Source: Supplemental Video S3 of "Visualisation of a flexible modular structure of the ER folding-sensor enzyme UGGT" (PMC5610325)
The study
UGGT is a large (about 160 kDa) enzyme of the endoplasmic reticulum that adds glucose to incompletely folded glycoproteins. It has an N-terminal folding-sensor region and a C-terminal catalytic domain. The authors study the purified full-length protein from the thermophilic fungus Thermomyces dupontii by crystallography, X-ray scattering, electron microscopy and high-speed atomic force microscopy (AFM).

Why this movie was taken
Other AFM movies show the enzyme under ordinary imaging. Here the AFM tip was used to disturb the molecule intentionally, and the force was later removed; the times of these steps are not stated. The protein carries an N-terminal His6 tag that holds it on Ni2+-treated mica in buffer with Ca2+, at room temperature. There are no cells or fluorescent markers: in AFM images, brighter normally means higher above the surface. Single panel; images were taken at 10 frames per second. No clock or scale bar is visible in the frames supplied, and playback speed is not stated.

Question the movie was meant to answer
How does the shape of a single UGGT molecule respond to force from the AFM tip, and what does it do once that force is removed?

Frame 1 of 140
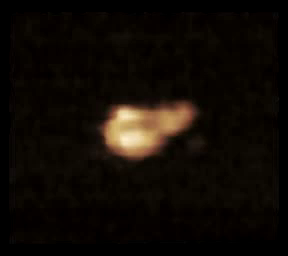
A single UGGT molecule sits on the mica in what looks like a folded, multi-domain state, with its modules still joined into one compact particle. In the ER, UGGT acts as a quality-control checkpoint: its N-terminal region senses incompletely folded glycoproteins, and its C-terminal domain transfers glucose from UDP-glucose onto their N-glycans, a Ca2+-dependent step that lets lectin chaperones rebind them. Structural work elsewhere shows the sensor region as several thioredoxin-like domains plus β-sandwich modules curved around a cavity. Here there is no substrate, so the movie tests mechanics rather than catalysis.

The molecule shows a broad main body with two high ridges flanking a lower groove, and a smaller, lower lobe extending from one side through a slightly depressed neck. The body is very likely the sensor region and the side lobe the catalytic domain: in the same study's ordinary-imaging movies, the large body stays fixed when the His6 tag is N-terminal, and the small lobe stays fixed when the tag is C-terminal. The sizes fit too, since the sensor makes up about 80% of the enzyme (PMC4255179). The N-terminal tag used here should therefore hold the body and leave the lobe freer to swing. A faint separate particle beside the molecule offers a fixed point on the mica.

The experiment asks whether tip force bends the joints between domains, which could spring back, or unfolds the domains themselves, which might not. One frame cannot tell whether extra force is already acting, so this shape is the reference.

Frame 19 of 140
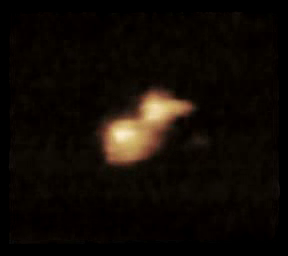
The UGGT molecule is flexing at the joints between its domains while staying in one piece, and it ends this interval with its two parts more distinct. The main body repeatedly changes outline and switches between one and two high points. A notch opens between it and the side lobe, partly fills in, and then reappears, leaving two rounded masses joined by a short neck. The side lobe has pivoted by roughly 40 degrees around the body without moving farther from it, and now carries a tapered projection.

Because the masses stay tall and connected, hinge motion or domain rearrangement explains this better than wholesale unfolding. The projection could be a displaced module or a locally loosened segment. Brief ragged edges along the scan lines suggest parts moved, or were pushed, while being scanned, so some of the fine shapes are not real structures.

The main body stays in place, consistent with tethering there, but the tag is not visible. Thermal motion could account for much of this: under ordinary imaging of the same construct, the small lobe also swings around a fixed body by tens of degrees between images. These frames do not show when the added force begins.

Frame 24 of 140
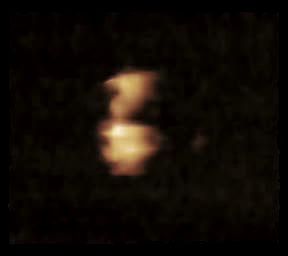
UGGT opens further here, as its side lobe swings around the main body and moves away from it without detaching. The lobe first stretches sideways into a sharp streak along the scan line. By the next distinct image it has pivoted to a new side of the body, and its center is clearly farther away, joined only by a narrow, lower neck. The swing occurs between successive distinct images; the unchanged stretches are repeated pictures, so they do not show that either pose is stable.

A flexible linker between modules probably acts as the pivot, while the main body keeps its position, as a surface-held end would. The streak, the body's stepped edges and its abruptly cut-off far side suggest tip drag or motion during scanning. This could mark stronger tip force, but thermal swinging remains possible, and motion during the scan may exaggerate the stretch. The earlier tapered projection may likewise be partly drag. Both masses remain tall, so domain separation still fits better than global unfolding, although the neck could include locally unfolded chain.

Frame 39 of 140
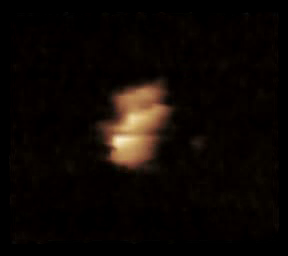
UGGT stays in one piece while its modules are repeatedly pulled apart and pushed together, ending shorter and more crowded but not back in its starting shape. The molecule first bows into a C, with the far lobe drawn out along the scan line and the body looking lower, then straightens into a dumbbell with a thick bridge. The lobe next comes back against the body, the gap fills into one column, and the molecule ends as three stepped masses without an open neck.

The quick return after each stretch suggests flexible linkers and contacts between domains that break and re-form, probably with most domains still folded. The body now also changes outline and gains a streak, so it is less rigid than I implied earlier, though its base stays put, as a tethered end should. Persistent streaks and steps suggest the tip is still disturbing the molecule; the very bright spike at the far end is probably the tip catching a loose part, not true height. This shortening therefore cannot yet be called recovery after force removal.

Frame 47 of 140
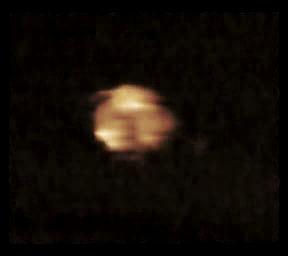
UGGT folds back on itself, going from an extended two-part shape to a compact, rounded particle. It first reopens into a bent dumbbell, its far lobe drawn sideways over a lower bridge, so the crowded shape before was only a passing state. The lobe then collapses onto the body as a broad wedge. By the next distinct image, the modules have spread into a rounded cluster, with higher masses around a lower, branched groove.

Modules that stay folded on flexible linkers could regroup this quickly, probably helped by re-forming contacts between domains; refolding of unfolded domains is not needed to explain it. The central low recalls the cavity of the curved sensor region, but loosely packed domains, or modules flattened by the tip, could look similar. The compactness is nearer the starting state, though the arrangement differs and no separate side lobe stands out. A thin side streak and ragged edge show that parts are still moving or being dragged, so force removal cannot be inferred.

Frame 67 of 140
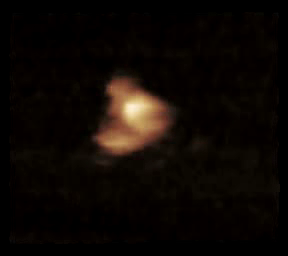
UGGT's modules now behave differently: one mostly stays compact and tall while the rest loosen, spread and then draw in. The rounded cluster is quickly dragged apart into streaked layers, so it was another passing arrangement rather than lasting recovery. A tall, rounded mass emerges at one corner of these layers. It then travels around the particle by about a third of the molecule's length, while a lower, broader portion beside it changes from two stacked arms to a slab and then a star with thin projections. Once, the tall mass is drawn into a sharp streak and looks lower, but it is round and tall again in the next distinct image. By the end, the lower portion has narrowed into two arms around an open notch, and the tall peak sits near the center, giving a small C-shaped particle.

The tall mass is probably a domain or tight pair of domains that stays folded and is moved as a unit, possibly the catalytic domain, though height cannot identify it. Because it travels while the mica background stays put, it is probably not the surface-held part. The lower arms could be modules lying flat on the mica, or partly unfolded chain, so local unfolding is now harder to dismiss. Smoother edges at the end may mean less tip drag, but one image cannot show force removal. No separated fragment is visible, though the smaller outline could hide loose, low-lying chain.

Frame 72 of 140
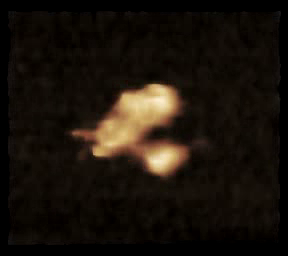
UGGT opens from the small C-shaped particle into a long, lumpy body with a rounded lobe on a thin, low bridge, so the compact form was again a passing state. It first distorts into a low column ending in a taller shelf, with flat, cut-off edges and sideways streaks that suggest the tip was still dragging modules during the scan. By the next distinct image, the modules have separated into a body with several high points and a side lobe across an open notch.

This resembles the starting layout of body, neck and lobe, though more open, so the modules probably kept their folds and rearranged on flexible linkers. It weakens my earlier suggestion of unfolded arms: the background also brightens, so the display range probably changed, and the arms may have looked low only beside a very tall peak. The lobe could be the catalytic domain, but its identity cannot be tracked through the distortion. A thin side projection and stepped edges remain, so force removal is still unproven.

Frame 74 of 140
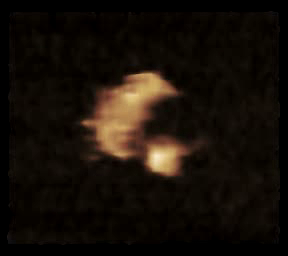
UGGT's long body bends into a crescent around a wider gap and loses height, while the side lobe stays tall and in nearly the same place. The body's high, rounded far end becomes a lower, tapered tip, and its lobe-side end turns ragged with streaks along the scan line. Because the lobe keeps its brightness, a display change alone does not explain the body's lowering. The body's modules have probably tilted, flattened or been pushed by the tip, with the joints between them bending; local unfolding is possible, but one streaked image cannot show it.

The bridge has faded to a trace. The lobe is probably still held by a thin linker too low or mobile to image well, since it has not drifted away, though adhesion to the mica could also hold it there. Here the lobe is the steadier part, which weakens my assumption that the body is the tethered end. The streaks give no sign that the force has been removed.

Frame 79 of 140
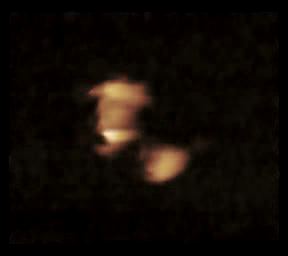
UGGT's main body bends and redistributes its modules while the side lobe holds its place, rounding up and shifting only slightly outward. The crescent first narrows into a slanted body with a tall far end tapering toward the gap and a low middle. By the next distinct image it has straightened into a column with a broad cap whose pointed edge faces the other way. The far end regained height at once, so its earlier lowering was probably tilting or pressing by the tip rather than lasting unfolding.

A faint, low bridge to the lobe reappears and then fades again, which supports a thin, mobile linker over a detached lobe held only by the mica. The lobe's dimming may partly reflect display scaling against the new tall peak.

The sharp bright band at the body's lobe-side end, beside an abrupt dark notch, probably marks the tip catching or moving a module mid-scan. The body is still being disturbed, so force removal remains unproven.

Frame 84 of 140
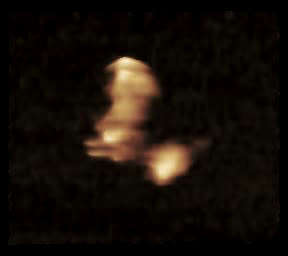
UGGT's main body stretches lengthwise while its side lobe stays put, so the modules appear to be pulled into a looser line without coming apart. The body first leans as its far end gathers into a tall dome, then by the next distinct image it straightens and extends farther from the lobe, with a slight waist; over the two steps it lengthens by about half. It remains tall along its length rather than thinning to a thread, so opening of joints between folded domains fits better than wholesale unfolding, although movement during the scan may exaggerate the length.

The bright patch at the body's lobe-side end persists through both new images, so it is probably a real tall module and not only the tip catch I proposed. That end now splays into sideways streaks, so tip disturbance probably continues. The low bridge to the lobe returns more clearly, further supporting a flexible linker. The faint mark just beyond the lobe is the small particle that has lain there since the first image, so it is probably separate material on the mica and not a loose segment of UGGT. Nothing yet indicates force removal.

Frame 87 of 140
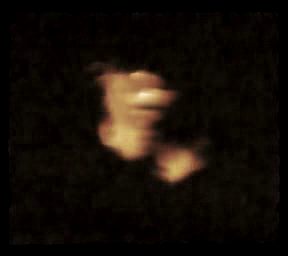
UGGT's main body recoils from its stretched line into a shorter, broader stack, and the disturbance shifts from one end of it to the other. The lobe-side end, splayed into streaks before, is now a smooth, rounded mass. Its modules have probably regrouped with their folds intact, because one imaging step would be very short for lost domains to refold. This also supports reading the earlier bright patch there as a real module.

The far end has lost its dome and spread sideways into steps, with a bright band jutting toward the gap, a dark slit beneath it and a faint wisp on the opposite side. A module there was probably pushed or swung while being scanned, so part of the broadening may be drag.

The side lobe moves slightly outward and looks smaller and lower, and its bridge has almost faded again, as expected of a mobile linker. One end has settled while the other is disturbed, so this is local recovery and not evidence that the force was removed.

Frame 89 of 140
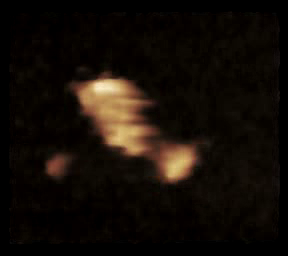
UGGT's main body leans over as its far end swings away from the side lobe, and a small, low particle now sits on the mica beside it with no visible link. The particle was absent one image earlier. It could be a module or chain segment pulled out by the tip on a linker too thin to image, a piece torn off, or unrelated protein landing from solution. If it returns to the body, a tethered module becomes more likely; a single appearance cannot decide.

The body has not clearly lost mass: its far end has regained a tall, smooth cap, so the module pushed sideways there has probably regrouped still folded. The gap-facing side is now serrated along the scan lines, and the lobe-side end is ragged again, so the settling I noted there was only momentary and tip disturbance probably continues.

The side lobe holds its place, regains size and height, and its low bridge returns, further supporting a flexible linker.

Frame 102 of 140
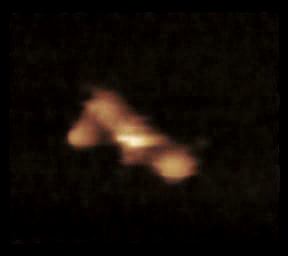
UGGT loosens into a bent chain of rounded modules, as the body's far end unfolds outward like an arm. That end is first torn into thin streaks along the scan line, then smooths and rounds up. It next puts out a short arm, which by the following image has swung down as a distinct lobe, leaving the body hooked around an open notch. The lobe's smooth, rounded form suggests a still-folded domain, or a few, pivoting on a flexible joint.

The separate low particle is gone by the next distinct image, without a visible path back. The new lobe swings out on the same side, so a tethered module remains plausible, but a passing molecule or swept-away fragment is not excluded.

A tall spot persists at the body's lobe-side end, probably modules stacked there, though its streaked shape suggests tip contact. The original side lobe keeps its place and its bridge thickens. The body's edges are smoother than before, so tip drag may be easing, but force removal is still unproven.

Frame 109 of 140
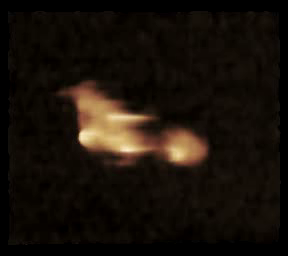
UGGT alternates between a closed and an open arrangement, with its modules rejoining as readily as they part. The body first closes against the arm lobe, filling the notch, while the side lobe rounds up, gains height and almost loses its bridge. By the next distinct image, the notch has reopened and the side lobe has drawn in to form one continuous chain with the body. The body then closes again, and the side lobe swings to a new position across a low neck. Reversals this quick fit folded domains pivoting on linkers, with contacts that break and re-form.

The arm lobe reappears rounded in nearly the same place, so it is probably a folded module, perhaps held by the mica. The side lobe now moves more, which weakens it as the tethered end. The central tall spot became smooth and round, supporting stacked modules, before giving way to sharp streaks. Those streaks contradict my suggestion that tip drag was easing; force removal remains unproven.

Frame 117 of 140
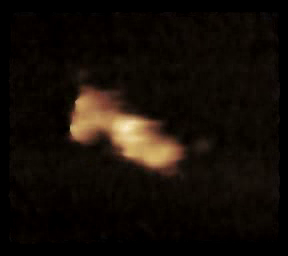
UGGT draws its side lobe back into the body, trading the dumbbell for a shorter, hooked chain. The body's far end first smooths into a sloping arm while the tall, round side lobe stays across a low neck. The far end then lowers relative to the center, and faint strands span the gap to the lobe. By the next distinct image the neck is gone, and the lobe and tall center form one thick segment. The strands could be flexible linker or loosened chain, but tip drag can draw similar lines.

The joining probably reflects contacts re-forming between folded modules, since the lobe stays rounded until it merges. As it merges, a notch opens between the center and the arm lobe, so one joint closes while another opens. The arm lobe now looks lower, partly from display scaling.

The small particle fixed on the mica reappears beyond the merged lobe once the lobe no longer covers it, so nothing was shed there. Sharp streaks have softened, but stepped edges remain, so neither force removal nor recovery of the starting shape is shown.

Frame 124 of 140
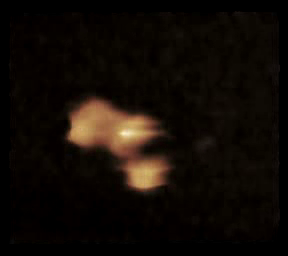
UGGT gives up the joint it had just closed and closes the one it had opened, again trading contacts between modules without coming apart. The merged side lobe is first drawn out into a tapered end, stretching the molecule into a sinuous chain. By the next distinct image, the lobe has pivoted around the tall center toward the notch side and is a separate block, joined through a thin streak. It then sits across a low neck, while the arm lobe merges with the far end of the body and fills most of the notch.

The lobe regains a compact form after being stretched, so it probably stayed folded and swung on a flexible linker. The pointed ends, and the tall center narrowing to a sharp streak, indicate continuing tip drag, so force removal is still unproven.

The small particle on the mica stays almost in place as the lobe swings away, confirming that it does not travel with UGGT and that the swing is not stage drift.

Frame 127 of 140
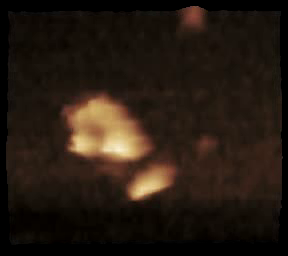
UGGT's body gathers into a compact ring while its side lobe turns and separates more clearly. In a single step between distinct images, the tall center loses its sharp streak, becomes a broad, smooth mass and moves toward the lobe. It now closes with the arm lobe and far end around a shallow low spot. These modules probably stayed folded and re-formed contacts, since unfolded domains would be unlikely to regain height so quickly. The low could be the sensor region's cavity or just a gap in loose packing.

The lobe becomes a slimmer, tilted oval slightly farther out, and the neck fades, leaving only faint material beneath the body. A thin linker probably still holds it, but detachment is not excluded.

Body plus side lobe recalls the starting layout, and the loss of streaks fits gentler tip contact, though the outer edge is still ragged and one image cannot prove force removal. The fixed particle stays put again, while another particle now appears at the scan's edge. In the same image the baseline rises in a broad band of scan lines, so the faint material around the neck is less certain than usual.

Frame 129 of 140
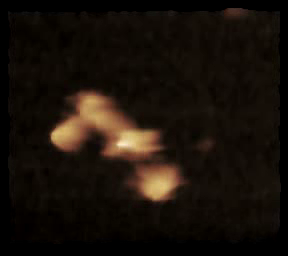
UGGT's body springs open from the ring into a bent chain, so that closure was another passing arrangement. In one step between distinct images, the contact between the arm lobe and the tall center breaks. The arm lobe swings outward as a smooth, rounded mass but stays joined to the far end, which continues through a slimmer segment to the center. The former low spot is now an open notch, so it was more likely a space enclosed by loosely packed modules than a fixed cavity. Separation at one contact while the others hold fits folded domains pivoting on linkers.

The center splits into steps and a sharp streak along the scan line, which contradicts my suggestion of gentler tip contact; force removal remains unproven.

The side lobe regains a broad, rounded form almost in place, so its slimmer shape was probably tilt or drag, not lost structure. Only a narrow gap separates it from the center. No distinct bridge stands out, but low material still fills the gap above the bare mica level, which favors a held lobe, although tip broadening at both edges could add to it.

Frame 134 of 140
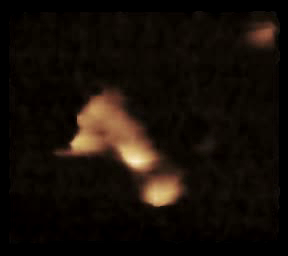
UGGT stretches into a chain of distinct rounded masses, then folds its arm lobe back against the body while the tall center and side lobe stay in line. In the extended image, five masses can be followed from the arm lobe through the far end, a middle segment and the center to the side lobe. This is what folded domains on flexible linkers should look like, though each mass may hold more than one domain. The center recovers from steps and a streak to a smooth dome at once, so it was probably tilted or dragged, not unfolded.

By the next distinct image, the arm lobe, far end and middle have closed around a shallow low, again trading an open joint for a closed one. A sharp tail moves from the side lobe, which rounds up again, to the arm lobe's cut-off base. Tip drag therefore probably continues, and force removal is still unproven.

The side lobe stays near the center across a low gap, so a linker remains likely. The particle at the scan's edge vanishes, then appears farther in, probably a separate mobile molecule.

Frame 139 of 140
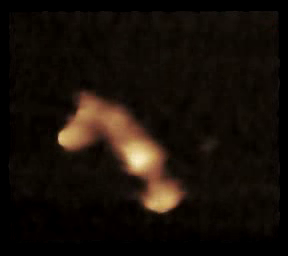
UGGT reopens its folded arm into a hooked chain, then largely holds that layout across two distinct images. The arm lobe first swings away from the middle segment and loses its sharp tail, turning the enclosed low into an open notch, while material fills the gap between the center and the side lobe. The center then smooths into a round dome, and that connection narrows to a clear neck. This continuous neck makes my earlier concern that the side lobe had detached unlikely, and it fits a flexible linker that images well only in some poses.

The masses stay rounded and tall after repeated stretching, so most domains probably kept their folds while the joints and contacts between them gave way. Weaker streaks and a steadier layout could mean gentler tip contact, but a blunt arm edge remains and the force change is not marked. The molecule is still more open than at the start, so full recovery is not shown. The particle at the scan's edge thins and disappears, as a separate mobile molecule would.

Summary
Under tip disturbance, UGGT probably behaves as sturdy folded domains joined by contacts that give way. No substrate was present, so the movie shows only its mechanics. The 140 frames hold 56 distinct images; at 10 images per second this is about 5.6 s, if none were skipped.

At frame 1, the molecule is compact: a main body, very likely the sensor region, and a side lobe, very likely the catalytic domain. By frames 19–24, the lobe pivots and then moves out on a low neck. During frames 39–67, the modules crowd, cluster, streak apart and regroup while the overall length stays near its starting value. The main change comes at frame 72: the molecule opens, and in every later image it is longer than at the start, typically by about 40%. Through frames 74–89 the body bends, stretches and recoils beside a fairly steady lobe. From frame 102, an arm lobe swings out and contacts open and close repeatedly. At frame 139, the molecule is a hooked chain of rounded modules.

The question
The movie answers this partly. Joints bend and contacts break, but modules usually become rounded and tall again within one distinct image, about 0.1 s. Frames 84–87 show recoil, 117–124 the side lobe merging and separating, and 127–139 repeated closing and opening.

The study's ordinary-imaging movies help separate tip effects from thermal motion. There, the same construct keeps a compact body with a swinging small lobe for 48 s, and its length never exceeds about 1.2 times its median. The early lobe swings fall roughly within that range. The lasting extension and the breakup of the body into several masses do not, so they are probably tip-induced.

The effect of removing force is not resolved. No frame marks the change, streaks persist late, and the smoother final images are too few. The compact states at frames 47 and 67 were temporary, and frame 139 does not restore the starting shape. Local unfolding remains possible.

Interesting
1. The molecule stays extended after frame 72. In crystals and simulations of a related UGGT, the catalytic domain forms a rigid unit with the β-sandwich modules, and its authors argue that pulling these apart by AFM is non-physiological (PMC8024514). So the separated lobe may reflect a broken interface that re-forms slowly, or mica trapping the open form, rather than normal flexibility. Confidence is low to moderate. Logged force with long low-force recovery, and a disulfide across that interface, would test this.

2. One joint sometimes closes as another opens (frames 117–124). Modules may compete for shared contact surfaces, which could help the sensor adjust its cavity. Confidence is low, since tip drag could do the same. Disulfide locks between sensor domains, or solution FRET, would test this.

3. A faint particle stays on the mica throughout, shifting only about a tenth of the molecule's starting length, so stage drift does not explain the swings; I am confident. Against it, part of the main body holds its place in the early and late images while the lobe swings, consistent with an N-terminal anchor. In frames 72–102 the lobe is also steady, so it may have stuck to the mica for a time. A disturbed C-terminally tagged molecule would test this.

